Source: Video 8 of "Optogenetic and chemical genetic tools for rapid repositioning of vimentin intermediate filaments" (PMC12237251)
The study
The authors build tools that couple vimentin to microtubule motors on demand, with a drug or with blue light, and use them in cultured cells to test how vimentin relates to other cytoskeletal systems, organelles and cell stiffness.

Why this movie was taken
It tests the local light-controlled version with mitochondria labelled. Live U2OS cells co-express Vim-mCh-SspB (tagged vimentin, magenta), Halo-MitoTag (mitochondria, cyan) and iLID-GFP-GCN4-ppKin14, a minus end-directed kinesin that is not displayed. Blue light makes iLID bind SspB, which is meant to recruit the motor to vimentin. Blue boxes mark the illuminated regions (two are drawn); each gets a 113-ms scan of 488-nm light every 4 s. The blue dot at top right means pulsing is on. Single merged panel, spinning disc confocal. The clock is mm:ss, from 00:00 to 10:00 over 31 frames (about 20 s apart). Scale bar 20 µm.

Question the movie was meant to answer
When blue light is applied to a small region, what happens to vimentin and to mitochondria, inside the box and elsewhere in the cell, and over what time?

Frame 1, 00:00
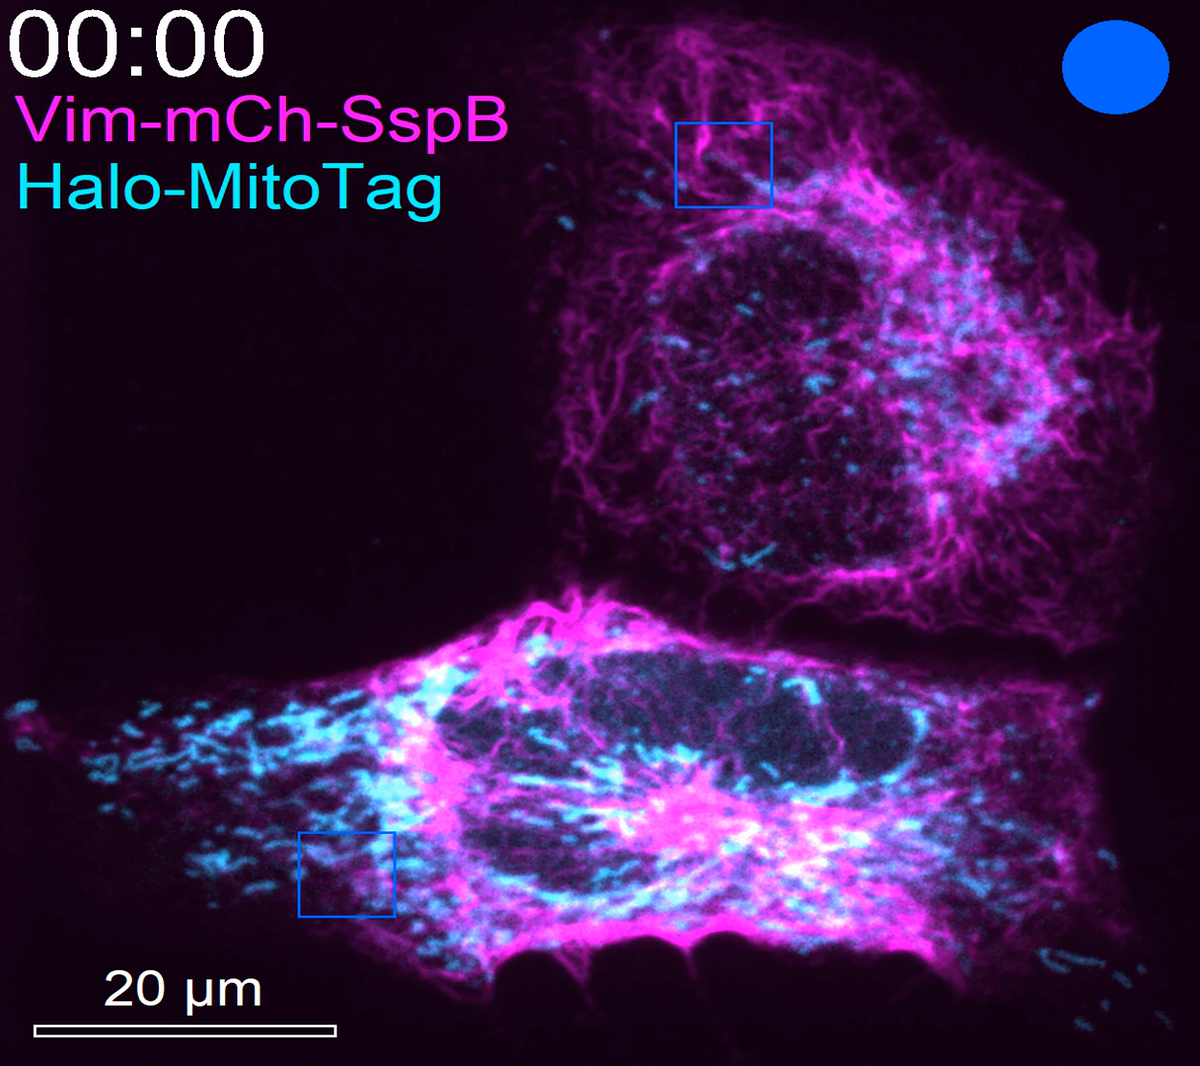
Vimentin forms long, flexible filaments that fill the cytoplasm, normally spread outward in part by kinesin-1 along microtubules and linked to organelles and other cytoskeletal systems. Mitochondria travel on the same microtubules with their own motors, and studies in other cells report vimentin binding and anchoring them. Here blue light should couple vimentin to ppKin14, which walks toward microtubule minus ends, usually near the cell centre. If filaments leave the box, mitochondria might be dragged along, be released, or stay put on their own tracks.

Pulsing has just begun, so this is close to the starting state. The upper cell holds a fine vimentin mesh reaching almost to its edge, with most mitochondria gathered on one side of the nucleus; its box covers peripheral mesh with few mitochondria. The lower cell already concentrates vimentin in a juxtanuclear mass and thick edge bundles around several nuclei or nuclear lobes. That may be its natural organisation, or some motor binding before illumination; one frame cannot say. Its mitochondria extend into a process where vimentin is sparse, so they can evidently occupy regions without a dense vimentin network. The lower box, about 6 µm wide, contains both, making it the better test of co-movement.

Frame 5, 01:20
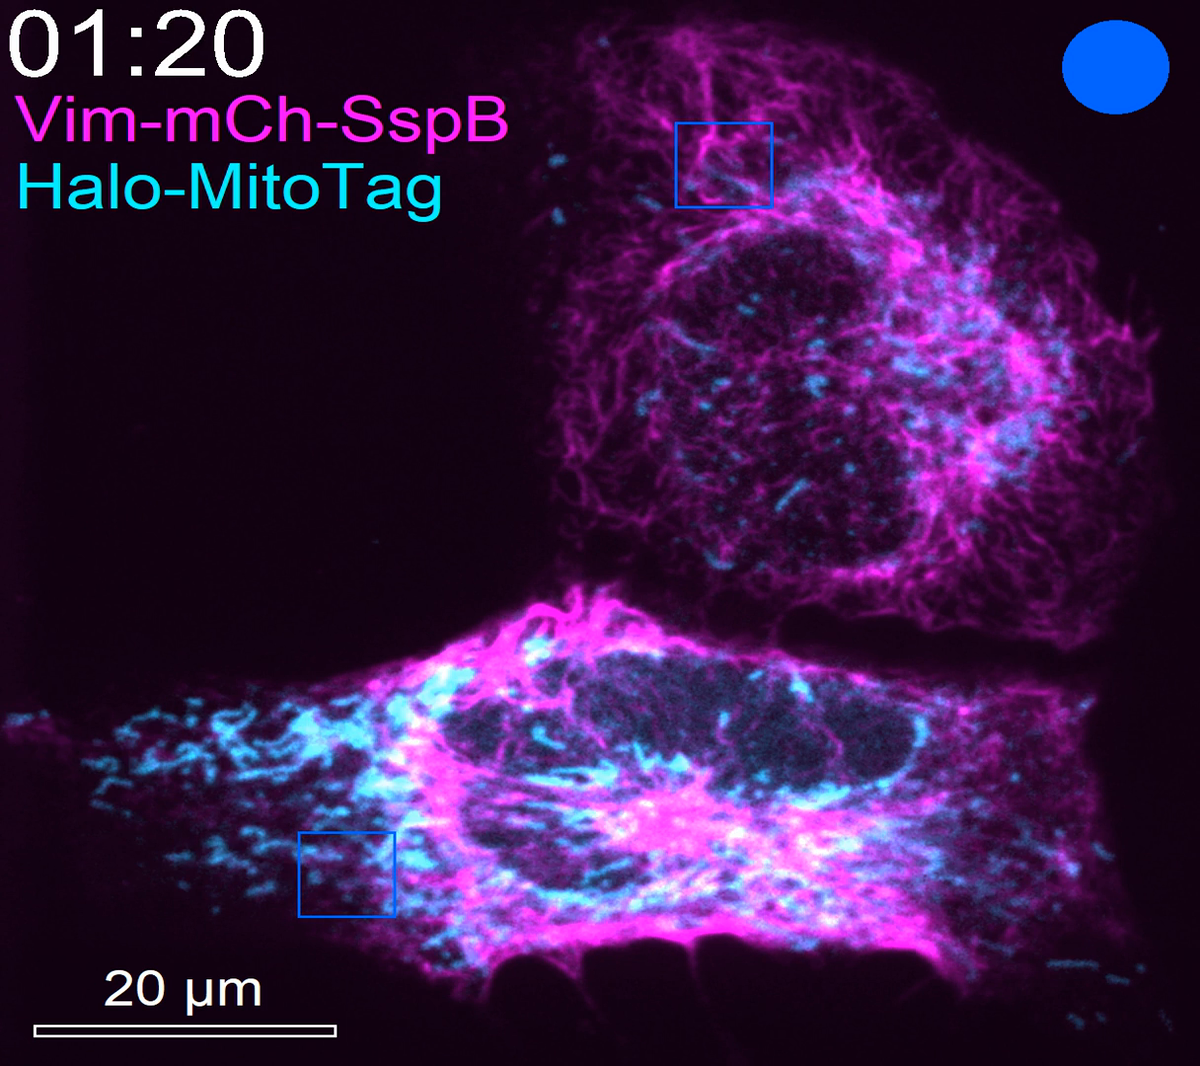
In the lower cell, the illuminated vimentin is starting to give way: after about a minute without net loss, signal in the box drops by about a fifth in the last 20 seconds, more than in unlit parts of the cell. That fits ppKin14 being recruited and pulling filaments toward microtubule minus ends, the delay probably being the time for motors to build up against the network's anchors, though local bleaching could contribute. Mitochondrial signal in the box falls over the same interval by a similar fraction, although short, rearranging pieces remain, an early hint that some mitochondria move with the filaments.

The response already reaches beyond the box: the juxtanuclear vimentin mass has begun to slide toward the illuminated side, by less than 1 µm, and the dark zone between them has lost about a third of its area. The connected network probably passes the pull along. The upper cell's boxed mesh shifts slightly but does not clear. Its filaments may be better anchored or crosslinked, or its motor level may be lower; the motor is not displayed, so these cannot be separated. Mitochondria in the lower cell's process keep changing shape and position, probably ordinary motility.

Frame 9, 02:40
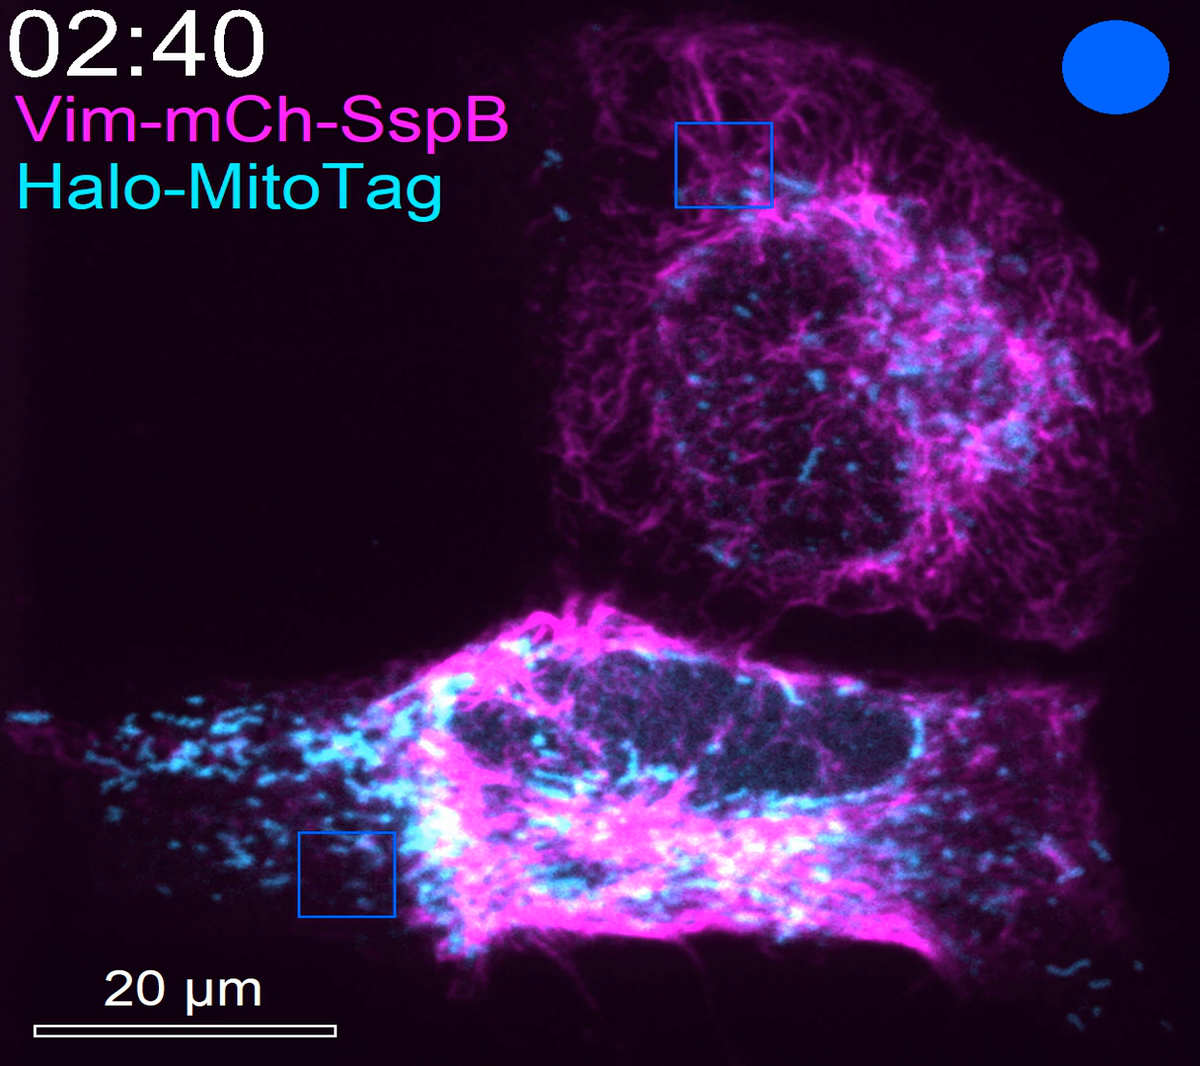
The lower cell is now contracting its vimentin network from both sides. The box has lost about 60% of its vimentin signal as the filaments beside it pull about 2 µm inward into a dense, sharp-edged front, while the juxtanuclear mass on the far side slides 2 to 3 µm toward that front. Movement of whole structures makes bleaching alone unlikely and fits ppKin14 pulling filaments that drag their connected neighbours. The far mass moves toward the light, so the filaments are not simply being hauled to that mass; they converge between it and the box, perhaps on minus ends there or because tension shortens the whole network. Microtubules are not labelled, so this is a guess.

Mitochondria follow much of this motion: those in the sliding mass shift with it, many crowd at the front, and the box has lost mitochondrial signal about as fast as vimentin. A few fragments remain in the box and many stay in the process, so coupling is strong only where the network is dense. The sliding mass now covers most of the smaller dark zone, so that zone was probably not a nuclear lobe. In the upper cell, strands entering the box look straighter, possibly under tension, but the mesh has thinned only slightly and most mitochondria keep their places.

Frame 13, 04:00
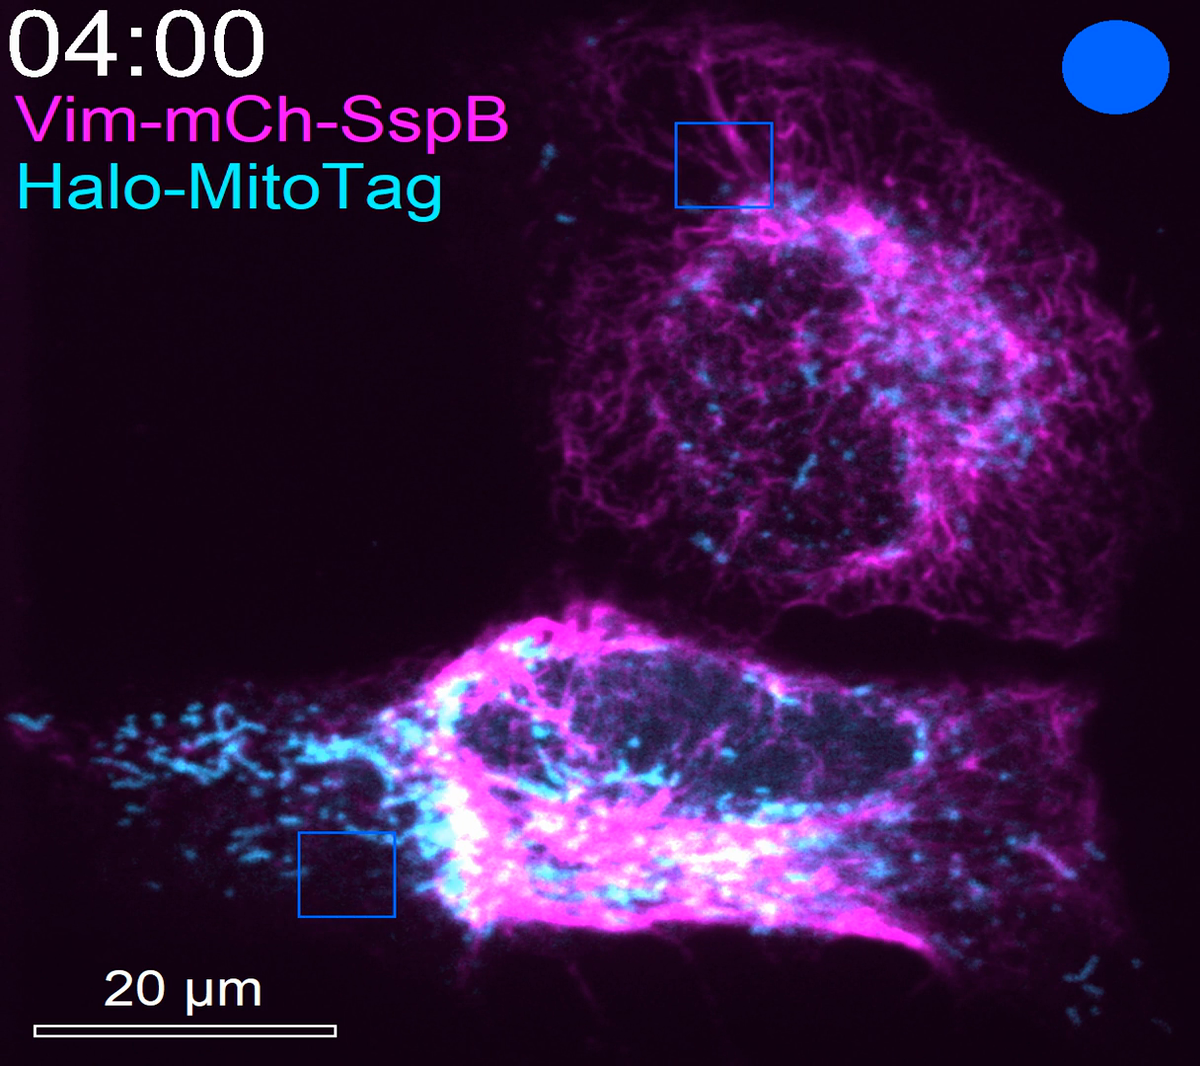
The lower cell is now compacting its retracted network more than clearing new ground: the vimentin front advances only about another micrometre toward the nucleus and its lower corner pulls in, while the juxtanuclear mass slides roughly 2 µm more toward the front, squeezing the network between them. Slowing at the front would be expected if ppKin14 is working against an increasingly dense, crosslinked mass, or if most filaments in the box, where motor recruitment is driven, have already gone.

Mitochondria have largely left the box too, on the same time course as vimentin, and those along the front tighten into a dense rim whose outer edge sits roughly half a micrometre outside the filaments. Mitochondria in the sliding mass still travel with it. That supports dragging by entanglement or tethers, though their own motility could add to it. The process beside the box keeps its mitochondria as extended, rearranging tubules, so vimentin loss there has not collapsed them.

The upper cell now shows a clearer response: signal in its box has dropped to a little over half of the start, leaving a few oblique strands running toward the nucleus. This suggests a slower pull on better-anchored filaments. Vimentin farther away remains spread.

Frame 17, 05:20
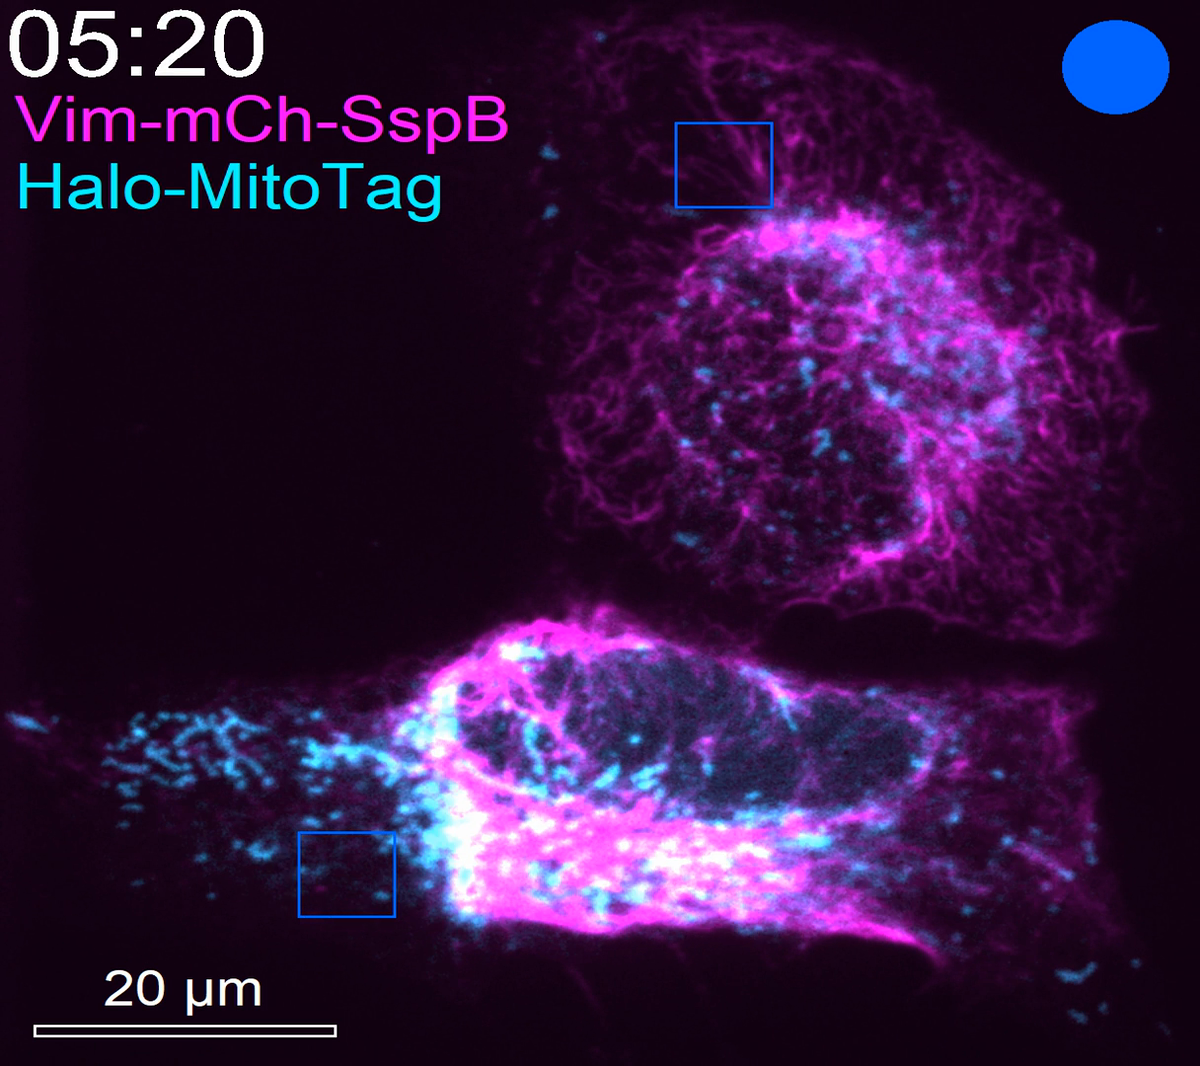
The upper cell is now gathering vimentin against its nucleus. The oblique strands left in its box fade and thin, while the vimentin just inward thickens into a dense cap along the adjacent nuclear edge. Loss in the box paired with gain on its nuclear side favours transport by ppKin14 over bleaching, although filaments bundling locally could also brighten the cap. Mitochondria beside the box have drawn back toward that cap, but the main cluster farther round the nucleus barely moves. The outer mesh also remains spread, so the pull seems to fade with distance, probably because distant filaments are held by other attachments.

The lower cell's front has slowed to about half a micrometre in this interval, consistent with few filaments remaining to be recruited or a compacted mass resisting further pull. Behind it, though, the juxtanuclear network still slides about 1.5 µm toward the front, carrying its mitochondria, so contraction continues on the unlit side. Mitochondria still rim the front and occupy the process, and a few small pieces lie in the vimentin-poor box. Individual mitochondria therefore do not need a dense vimentin network to reach or remain there.

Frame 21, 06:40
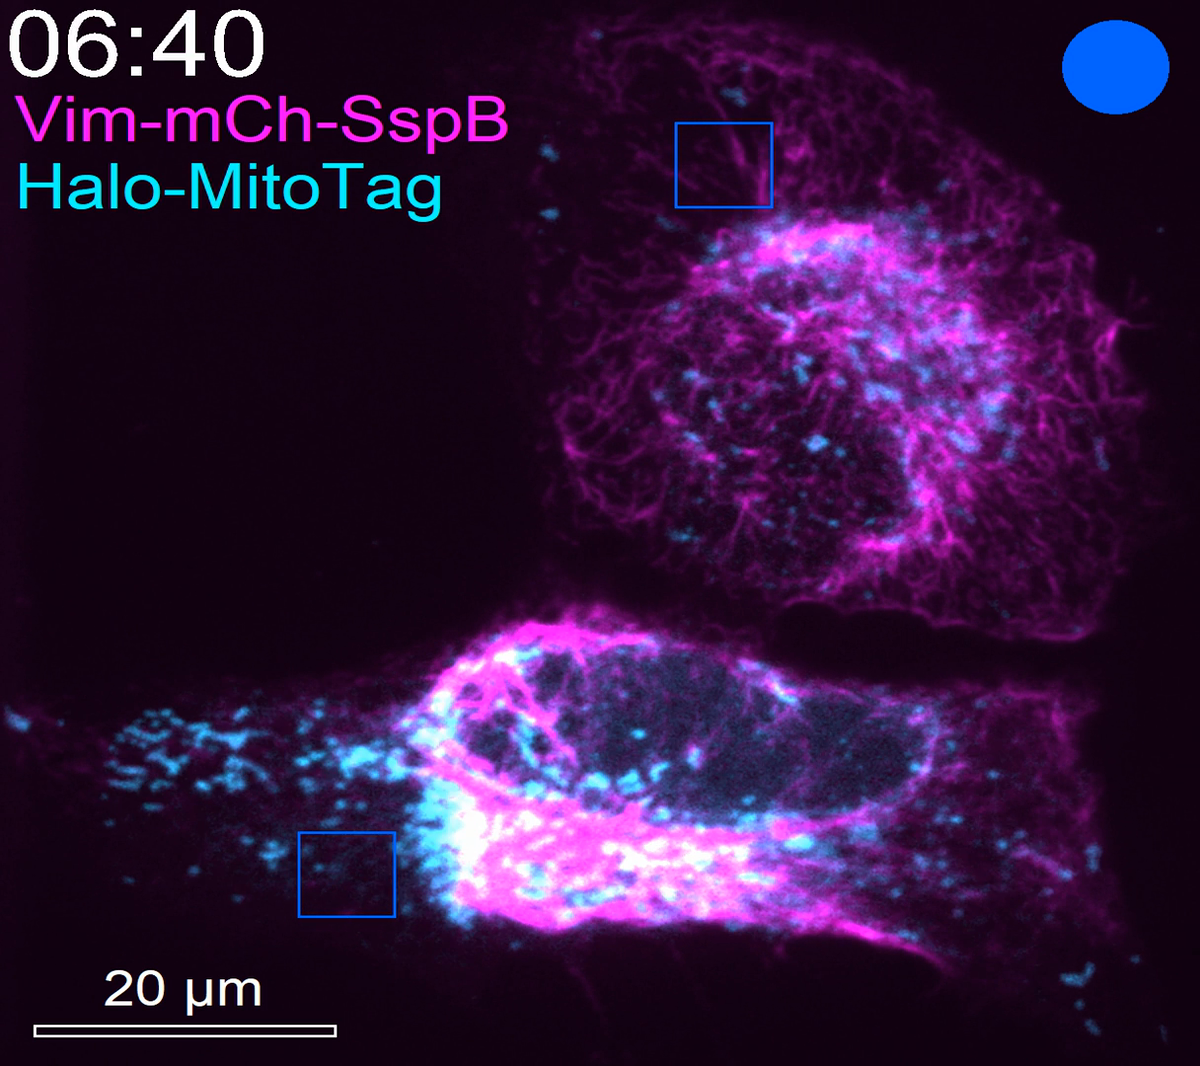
Both cells have slowed but neither has stopped. In the lower cell the vimentin front barely moves, so ppKin14 probably has few filaments left to capture in the box, or its pull is balanced by the compacted network. Yet the network on the far side of the cell still slides 1 to 2 µm toward that front, thinning where it came from, so tension is still being taken up. The upper cell's cap keeps shifting inward over the nuclear region by roughly half a micrometre, and its box loses a little more signal; oblique strands persist there and the outer mesh stays spread. Incomplete clearing fits filaments held by crosslinks or other attachments, or less motor.

Mitochondria outside the dense network remain more mobile than the vimentin. In the upper cell, a small piece lies on the peripheral side of the box, opposite to the vimentin pull, and others intermix with the cap. In the lower cell they still fringe the front, while those in the process look shorter and more separated than the earlier tubules. That could be fission, perhaps from light stress or lost vimentin support, but tubules leaving the focal plane would look similar.

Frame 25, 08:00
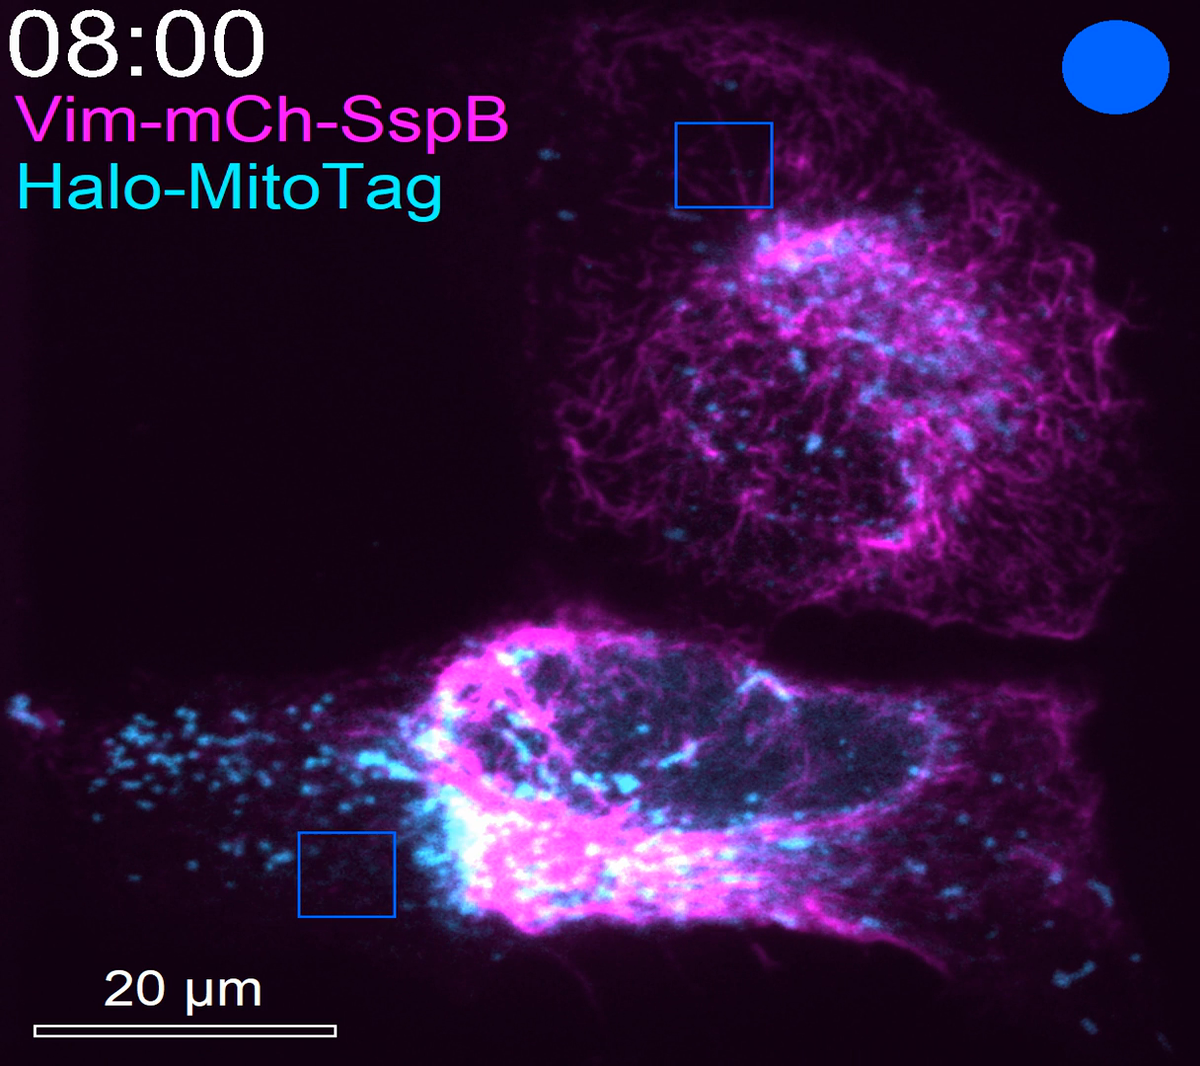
The upper cell is still pulling slowly. The strands in its box have thinned to a few faint ones, and the near flank of the cap has drawn back a few micrometres along the nuclear edge, with mitochondria leaving that flank too. This fits ppKin14 gradually working loose the remaining attached filaments and moving entangled organelles with them, although the cap is also slightly dimmer, so bleaching or focus may contribute. The outer mesh stays spread.

The lower cell's vimentin front holds within about a micrometre, and the far network's slide toward it has slowed to roughly a micrometre in this interval, so the whole contraction is winding down. Its mitochondria change most: those in the process shorten on average from about 1.7 to 1 µm, and nearly all the long tubules are gone. Vimentin texture stays sharp, which makes a focus change less likely and fission or beading more plausible. Yet over the nucleus, neighbouring pieces become one continuous rod, perhaps by fusion or by turning into the focal plane, so fragmentation is not uniform across the cell.

